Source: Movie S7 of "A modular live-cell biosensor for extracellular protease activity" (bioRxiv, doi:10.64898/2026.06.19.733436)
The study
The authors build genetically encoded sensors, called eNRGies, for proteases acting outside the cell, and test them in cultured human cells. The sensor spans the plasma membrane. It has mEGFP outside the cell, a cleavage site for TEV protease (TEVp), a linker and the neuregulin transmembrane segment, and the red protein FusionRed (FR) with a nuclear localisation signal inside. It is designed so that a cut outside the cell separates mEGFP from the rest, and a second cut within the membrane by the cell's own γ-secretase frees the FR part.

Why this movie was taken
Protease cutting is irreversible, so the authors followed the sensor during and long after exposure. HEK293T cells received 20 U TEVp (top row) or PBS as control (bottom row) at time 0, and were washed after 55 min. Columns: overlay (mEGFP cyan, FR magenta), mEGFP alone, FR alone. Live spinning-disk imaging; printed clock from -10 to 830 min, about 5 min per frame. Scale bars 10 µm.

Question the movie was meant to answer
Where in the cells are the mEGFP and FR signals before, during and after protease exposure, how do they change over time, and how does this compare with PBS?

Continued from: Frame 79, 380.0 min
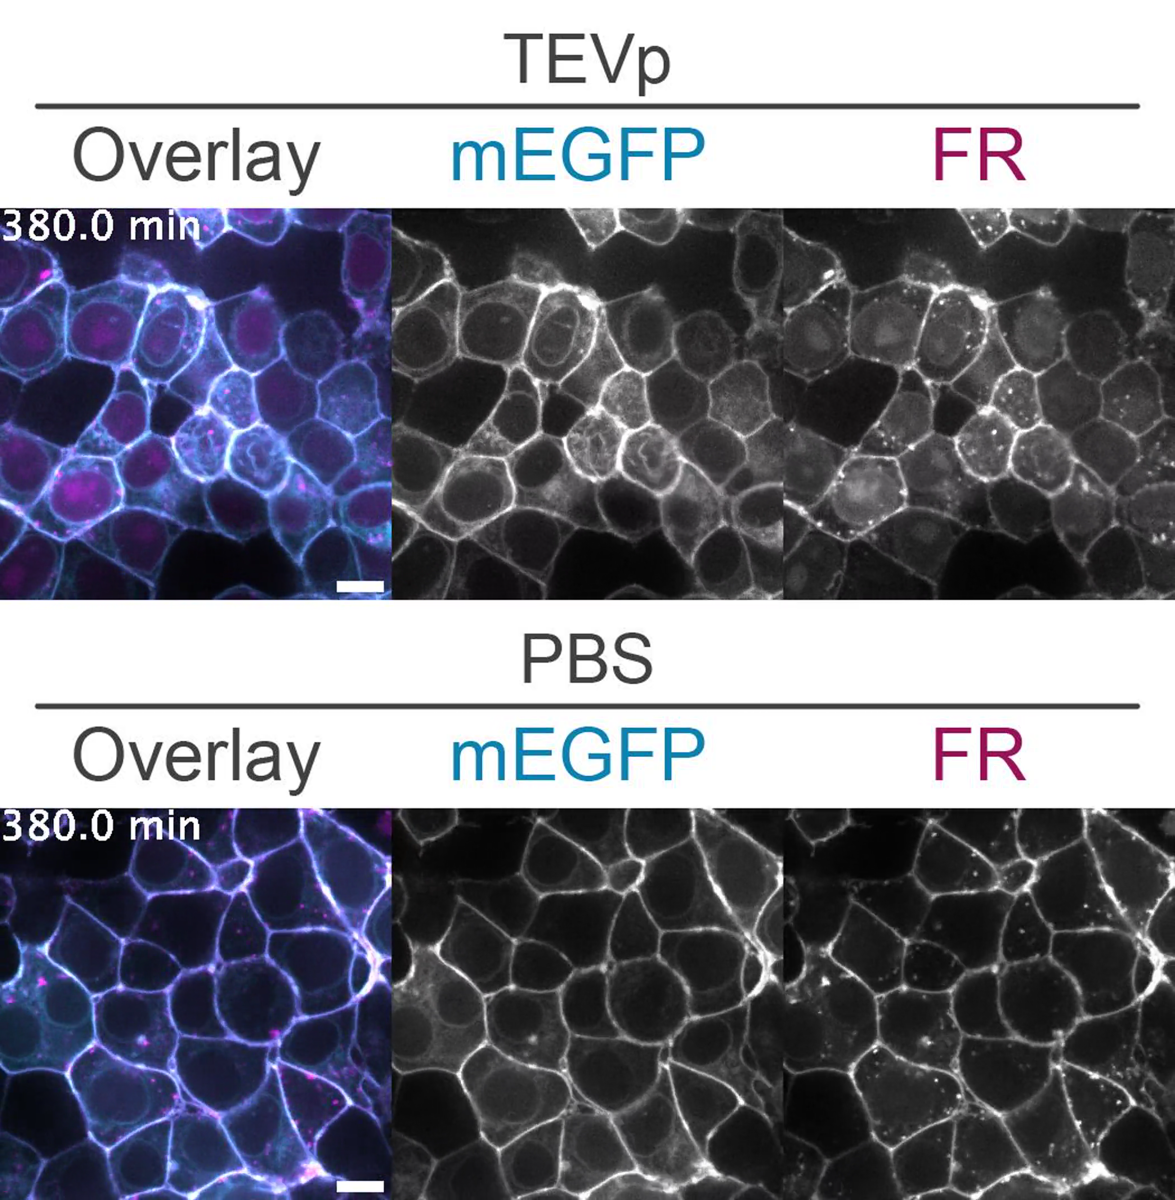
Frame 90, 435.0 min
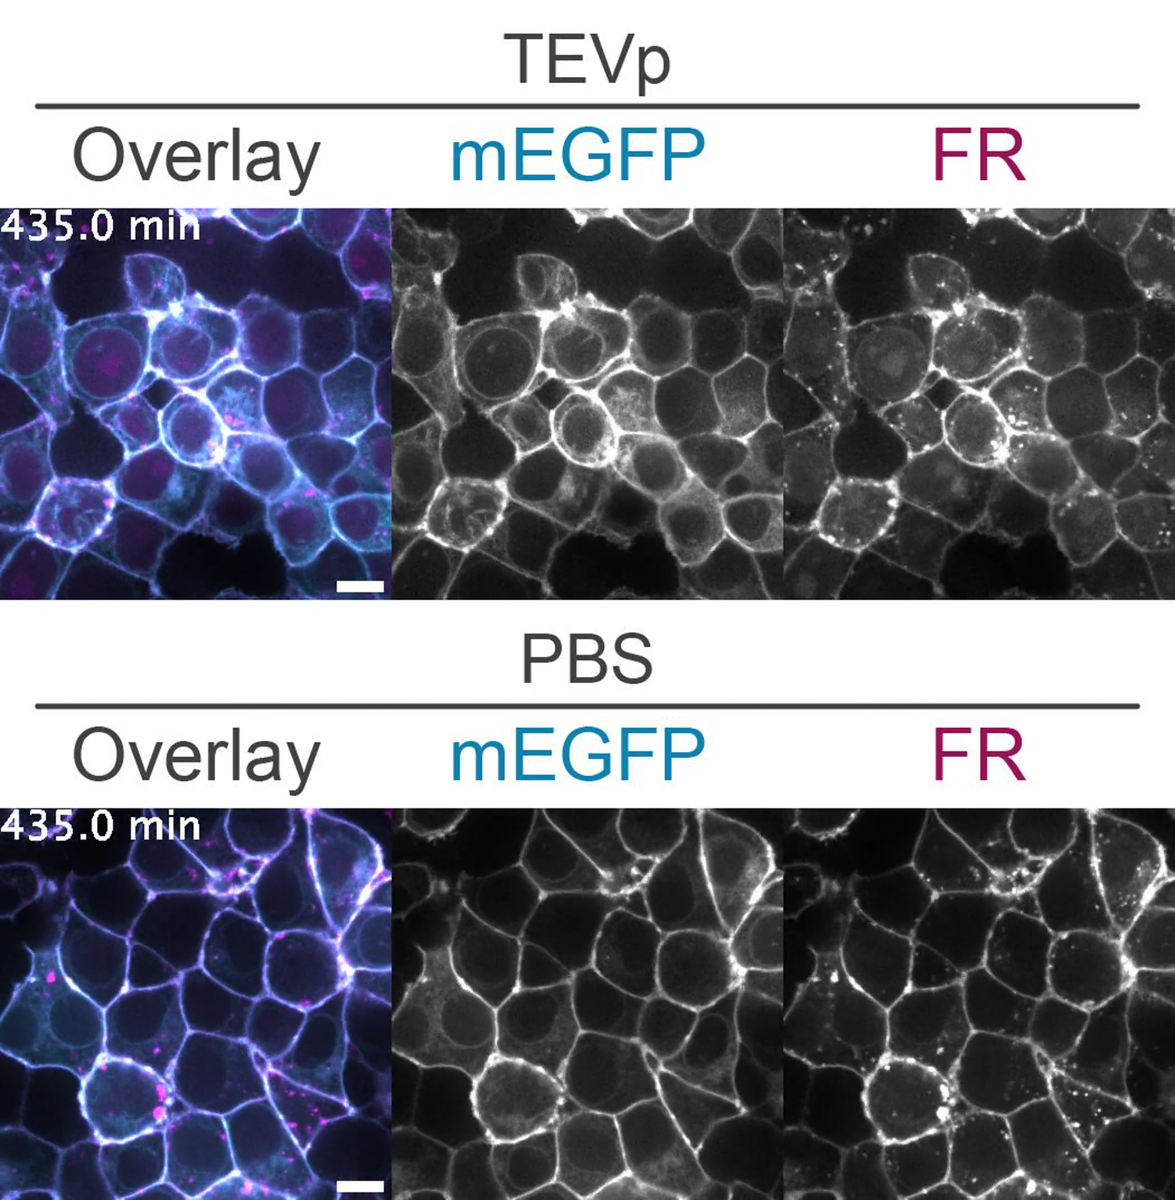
Cell division now claims another part of the nuclear record. The TEVp cell with the brightest remaining nucleus keeps FR there through 425 min, already dimmer than at 380 min. By 435 min it is round and beaded at its rim, with mEGFP-marked membranes tangled inside and no FR-filled nucleus. This is probably mitotic entry, with envelope breakdown dispersing the FR.

The strong expresser's daughters have meanwhile rebuilt their nuclei: their curved membranes give way to smooth mEGFP outlines. These nuclei regain little FR relative to the mother's, so re-import has not restored the old signal, probably because much FR had been degraded and the rest was shared between two cells.

Undivided cells lose nuclear FR gradually while keeping doubly marked borders, so intact sensor is still being maintained at the surface.

The round central PBS cell divides clearly, splitting into two beaded daughters by 405 min whose surfaces then smooth. Two more PBS cells lose their nuclear outlines and round up at about 425–435 min. Nuclei in this field stay dark throughout, so neither rounding nor division without TEVp loads FR.

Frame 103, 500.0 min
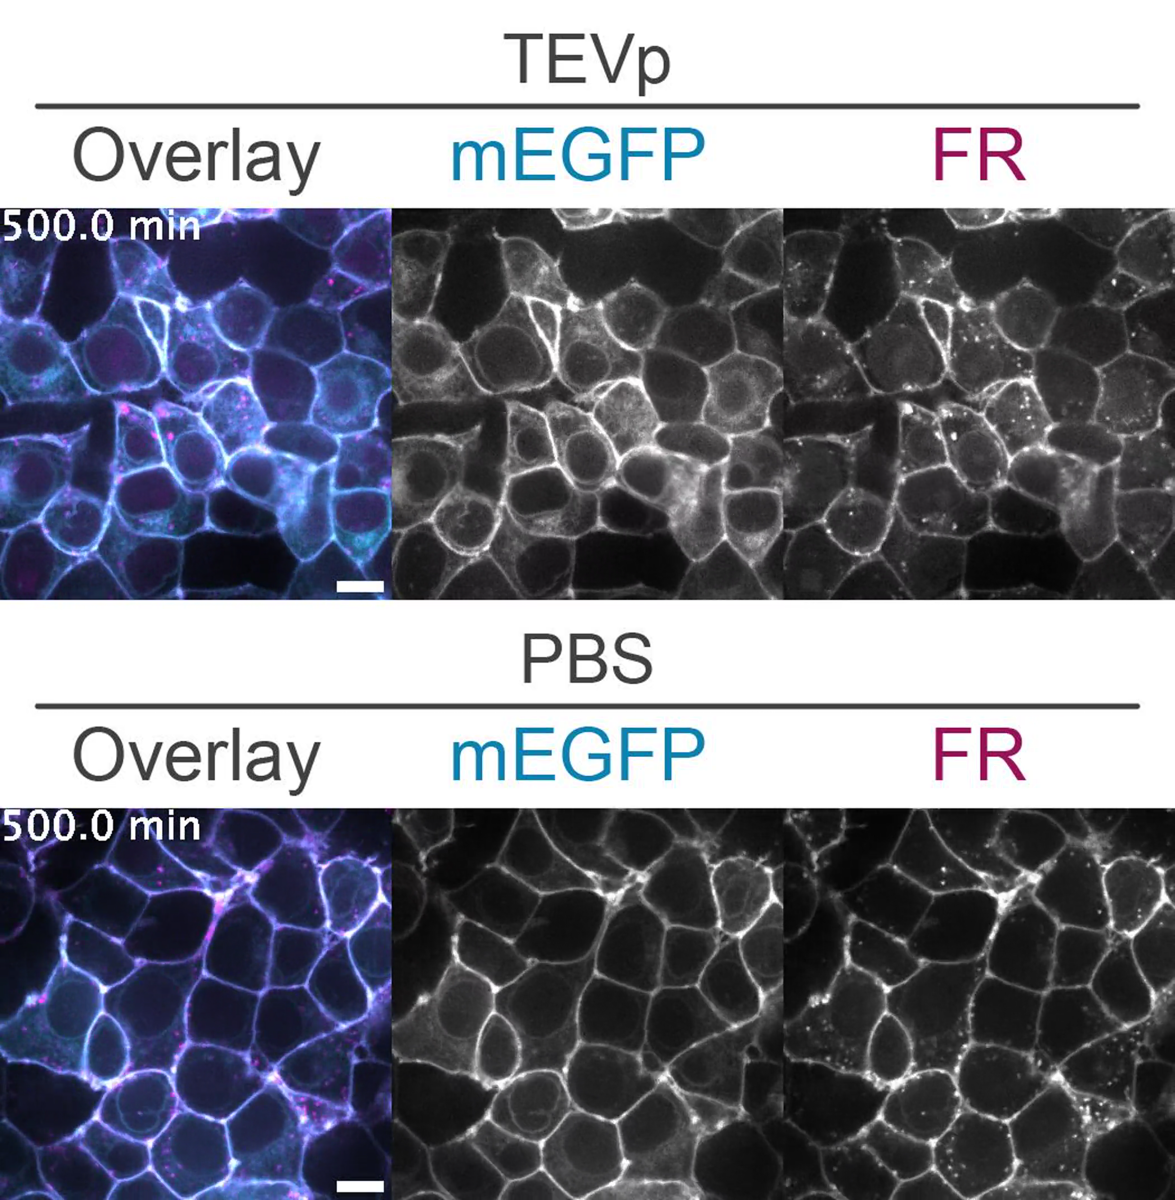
Two TEVp cells now pass through mitosis and leave it with their nuclear record largely erased. The one that was rounding at 435 min stays round and beaded through about 465 min and is smaller by 470 min. By 500 min it has curved mEGFP-marked membranes around its interior and little nuclear FR, though I cannot identify its sister. A second, whose nucleus still held some FR at 435 min, loses its nuclear boundary at 440 min and stays round until about 475 min. Curved membranes then close around a dimmer nucleus by 500 min; again no sister is resolved. The large undivided nucleus also fades gradually, consistent with continuing turnover.

Doubly marked borders persist even as cells shift and a gap widens among them. FR-rich puncta with little mEGFP are now conspicuous in several central TEVp cells, as in PBS. Since PBS cells make them too, they probably reflect routine endocytosis and acidic endolysosomes rather than renewed cutting.

Both round PBS cells divide by about 455 min, each leaving two small neighbours. A third rounds by about 460 min and by 485–490 min is smaller, with surface blebs and curved internal membranes, probably also after division. Their nuclei remain FR-poor, so mitosis alone does not load intact sensor's FR into nuclei.

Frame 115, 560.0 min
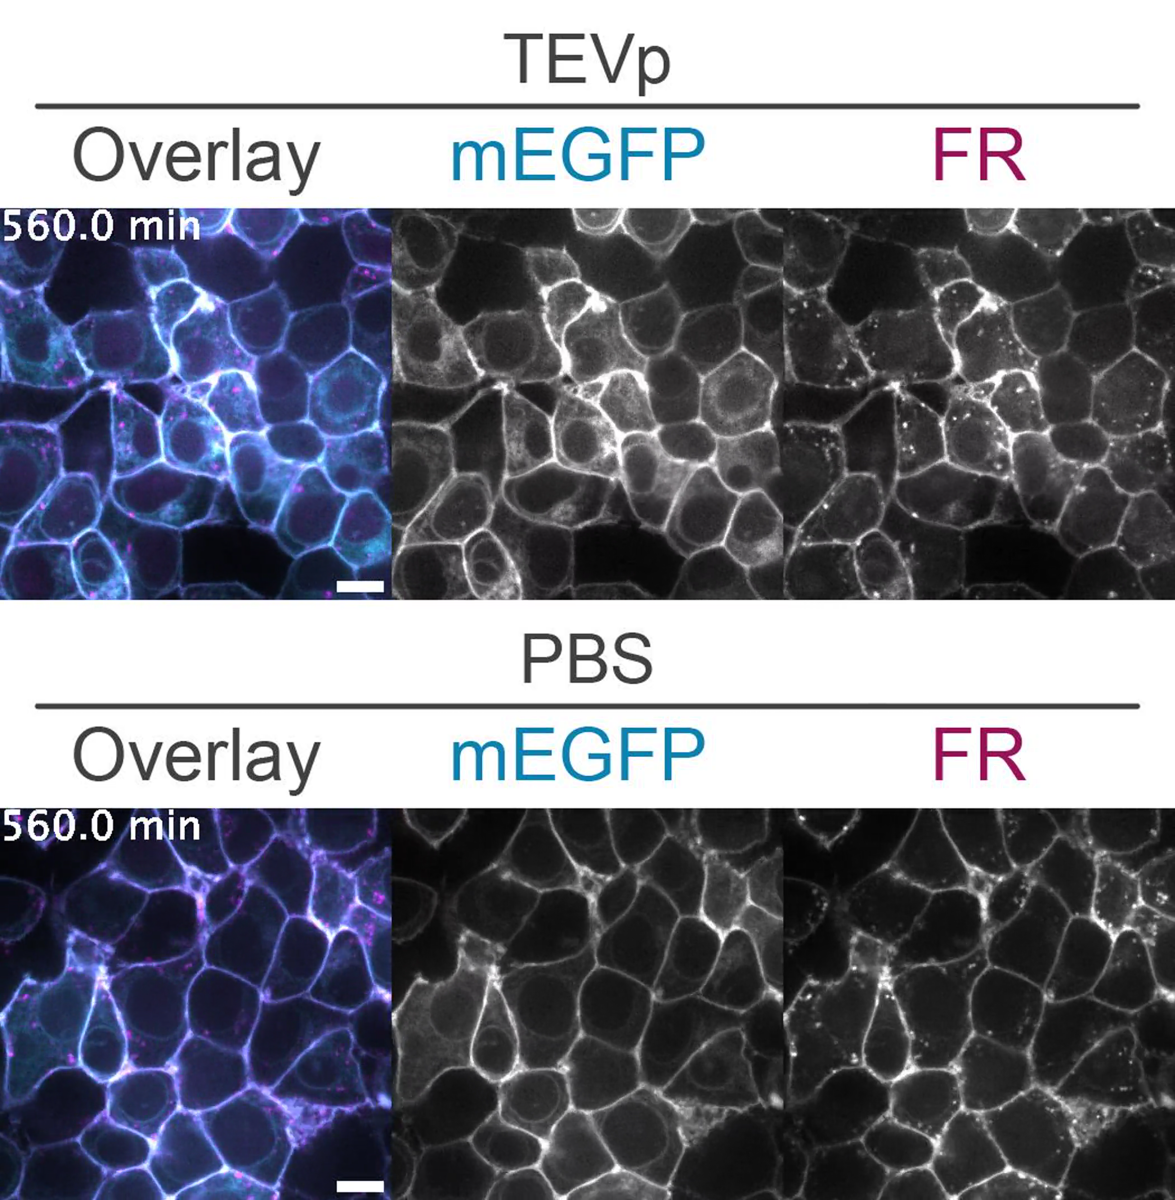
The TEVp cells are approaching their pre-exposure arrangement, with doubly marked borders and little nuclear FR. The large undivided nucleus near the strong expresser's daughters fades further and barely stands out from its cytoplasm at 560 min. Since it has not divided, turnover probably accounts for much of that loss. Bright mEGFP and FR persist together along central contacts even as cells shift and a narrow wedge-shaped cell widens, so the restored sensor remains largely uncut. ER-like mEGFP also persists, consistent with continuing supply.

The small cell that left mitosis by 500 min spreads and gains a smooth mEGFP nuclear outline, but its nucleus stays FR-poor, as in the other daughters. Another cell appears beside it from about 540 min and shows a clear nuclear outline by 560 min; it could be the missing sister or a neighbour entering the focal plane.

FR-rich puncta persist in both fields. PBS cells change shape, one stretching into a teardrop, while their borders stay doubly marked and their nuclei dark.

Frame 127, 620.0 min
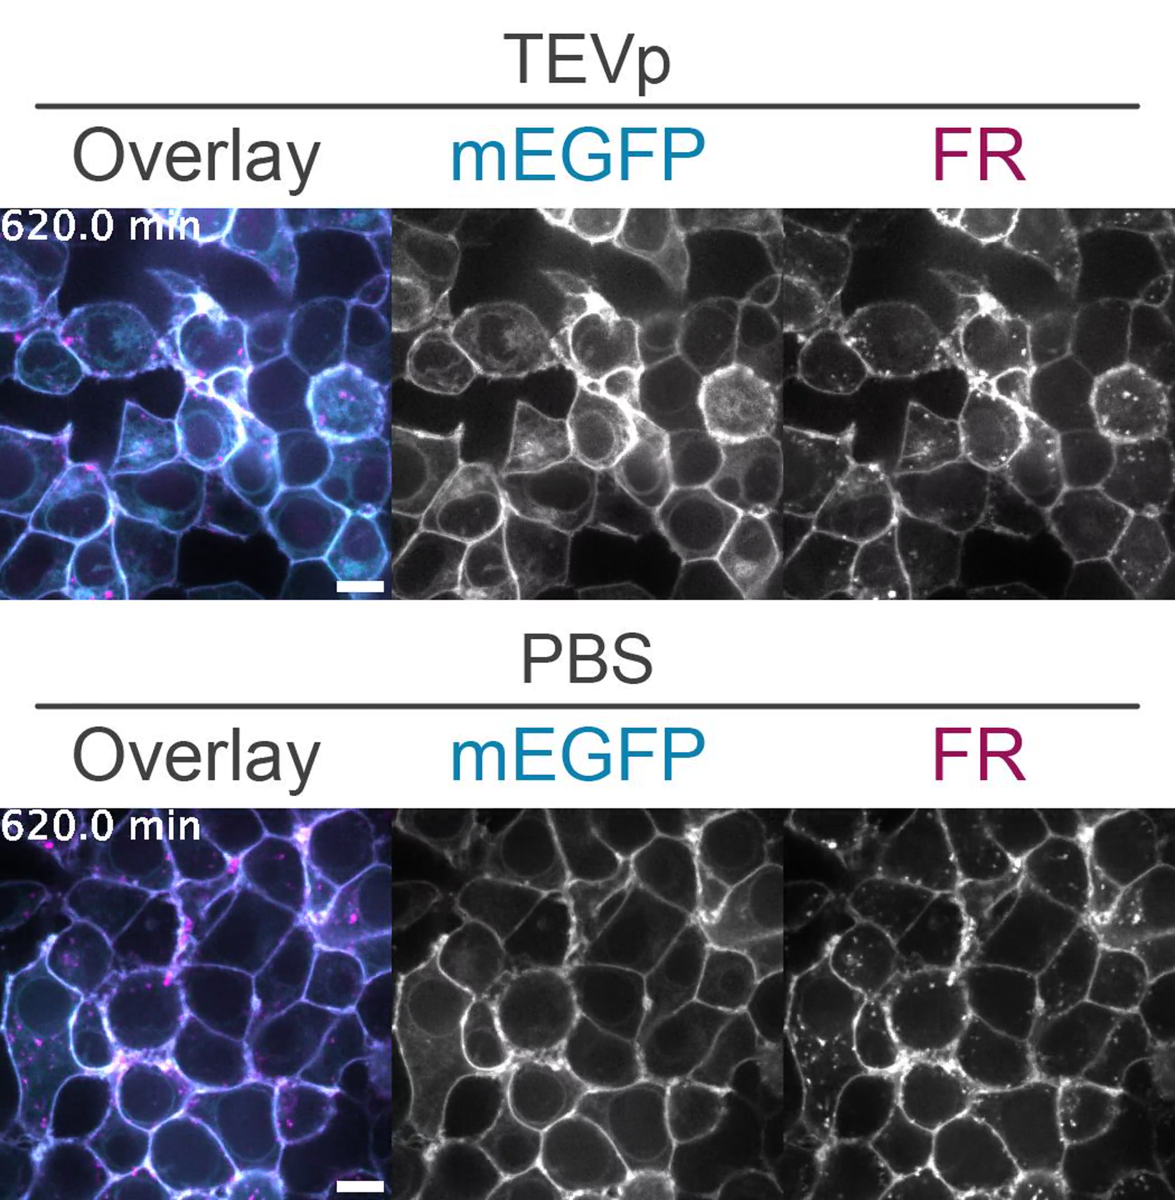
The TEVp cells keep dividing while their restored sensor stays intact. A cell near the edge of the field, with a clear nucleus at 560 min, rounds by about 580 min and splits in two by 600 min. Its better-resolved daughter then shows curved, mEGFP-marked membranes, probably ER and re-forming envelope. Another cell loses its nuclear outline around 590–595 min, rounds by 600 min and stays round through 620 min without a visible nuclear boundary, probably in mitosis. The large nucleus that had faded without dividing follows: its outline is intact at 615 min but gives way to tangled mEGFP-marked membranes at 620 min, probably envelope breakdown. All three had FR-poor nuclei beforehand, so unlike the earlier divisions these erase little remaining record.

The rounded cell's rim brightens in mEGFP and FR together, consistent with membrane gathering during rounding. Elsewhere, doubly marked borders persist as several central cells retract and gaps widen; the very bright contacts may partly reflect bunched or overlapping membrane rather than extra delivery. No nuclear FR rise suggests renewed cutting.

PBS nuclei stay dark and borders doubly marked, with FR-rich puncta still present, as the teardrop-shaped cell shortens. A large PBS cell rounds by 620 min with a beaded rim and no nuclear outline, probably entering mitosis.

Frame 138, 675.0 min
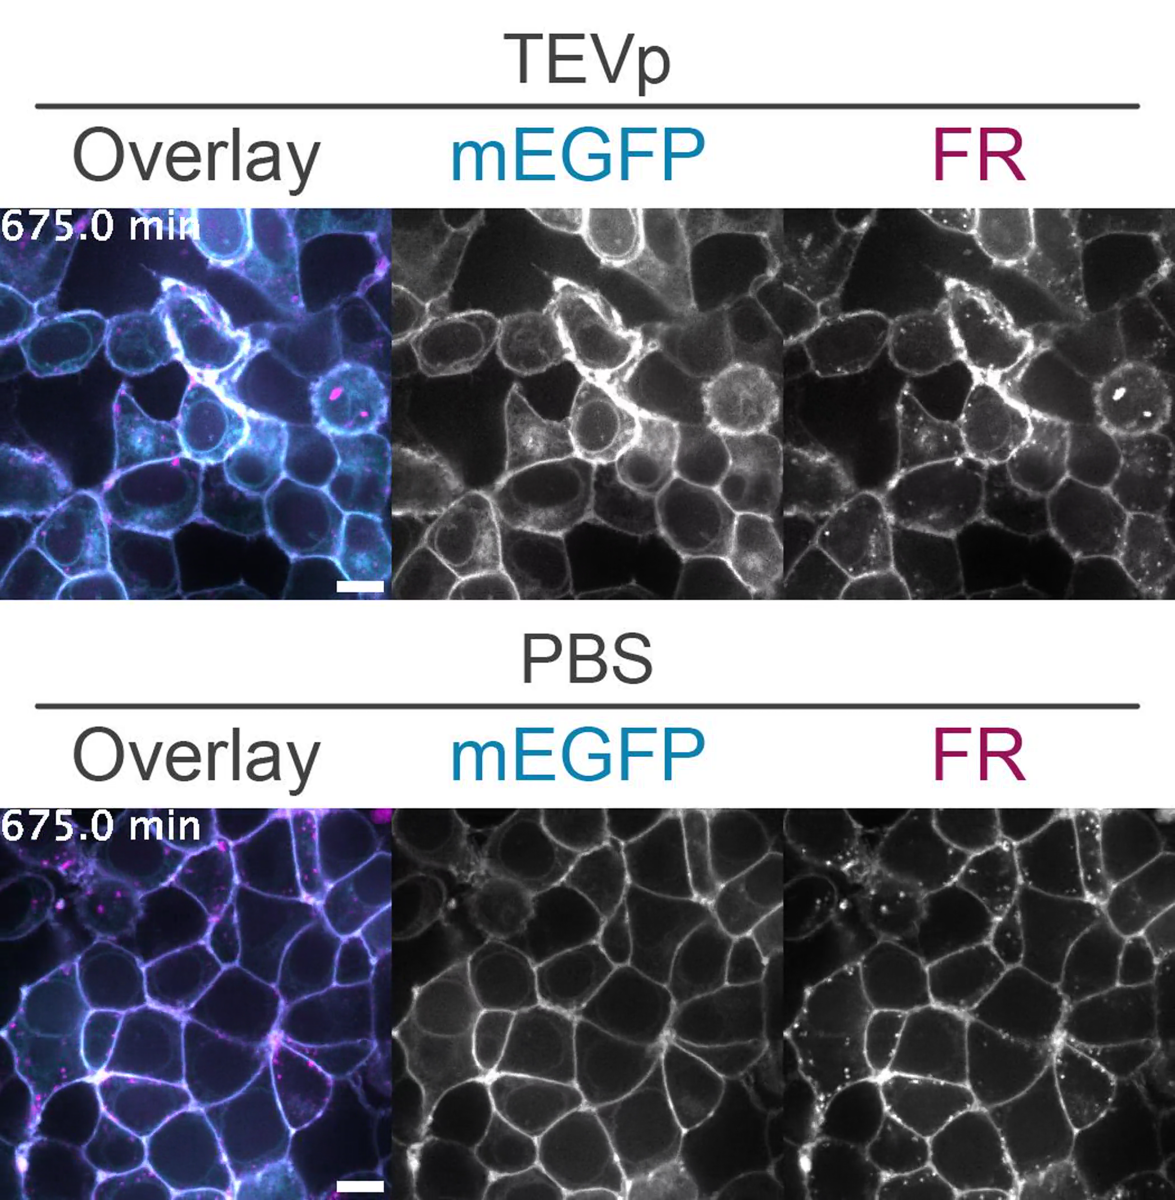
Cells in both fields keep dividing with their sensor intact. In PBS, the cell that was large, round and beaded at 620 min elongates by 630 min and is two cells with a doubly marked border between them by 635 min. The daughters then flatten against their neighbours and their rims smooth, as cortical tension probably relaxes and folded membrane spreads out. Both nuclei stay FR-poor, again showing that division without TEVp does not load FR. Another PBS cell rounds by about 655–665 min.

The TEVp cell whose large nucleus broke down at 620 min becomes round and beaded from about 630 to 665 min, then smaller and smoother by 675 min, probably leaving mitosis, though no sister is resolved. A cell at the edge of the field also rounds by about 650 min with no nuclear outline. The cell that rounded by 600 min is still round at 675 min with no nuclear boundary, which is long for mitosis and may mean a delay or arrest. Its FR puncta gather into a few large bodies poor in mEGFP, probably clustered endolysosomes rather than imported FR.

The brightest central TEVp cell spreads into an elongated shape with both markers along its rim. TEVp nuclei stay FR-poor, so surface sensor persists without detectable renewed cutting.

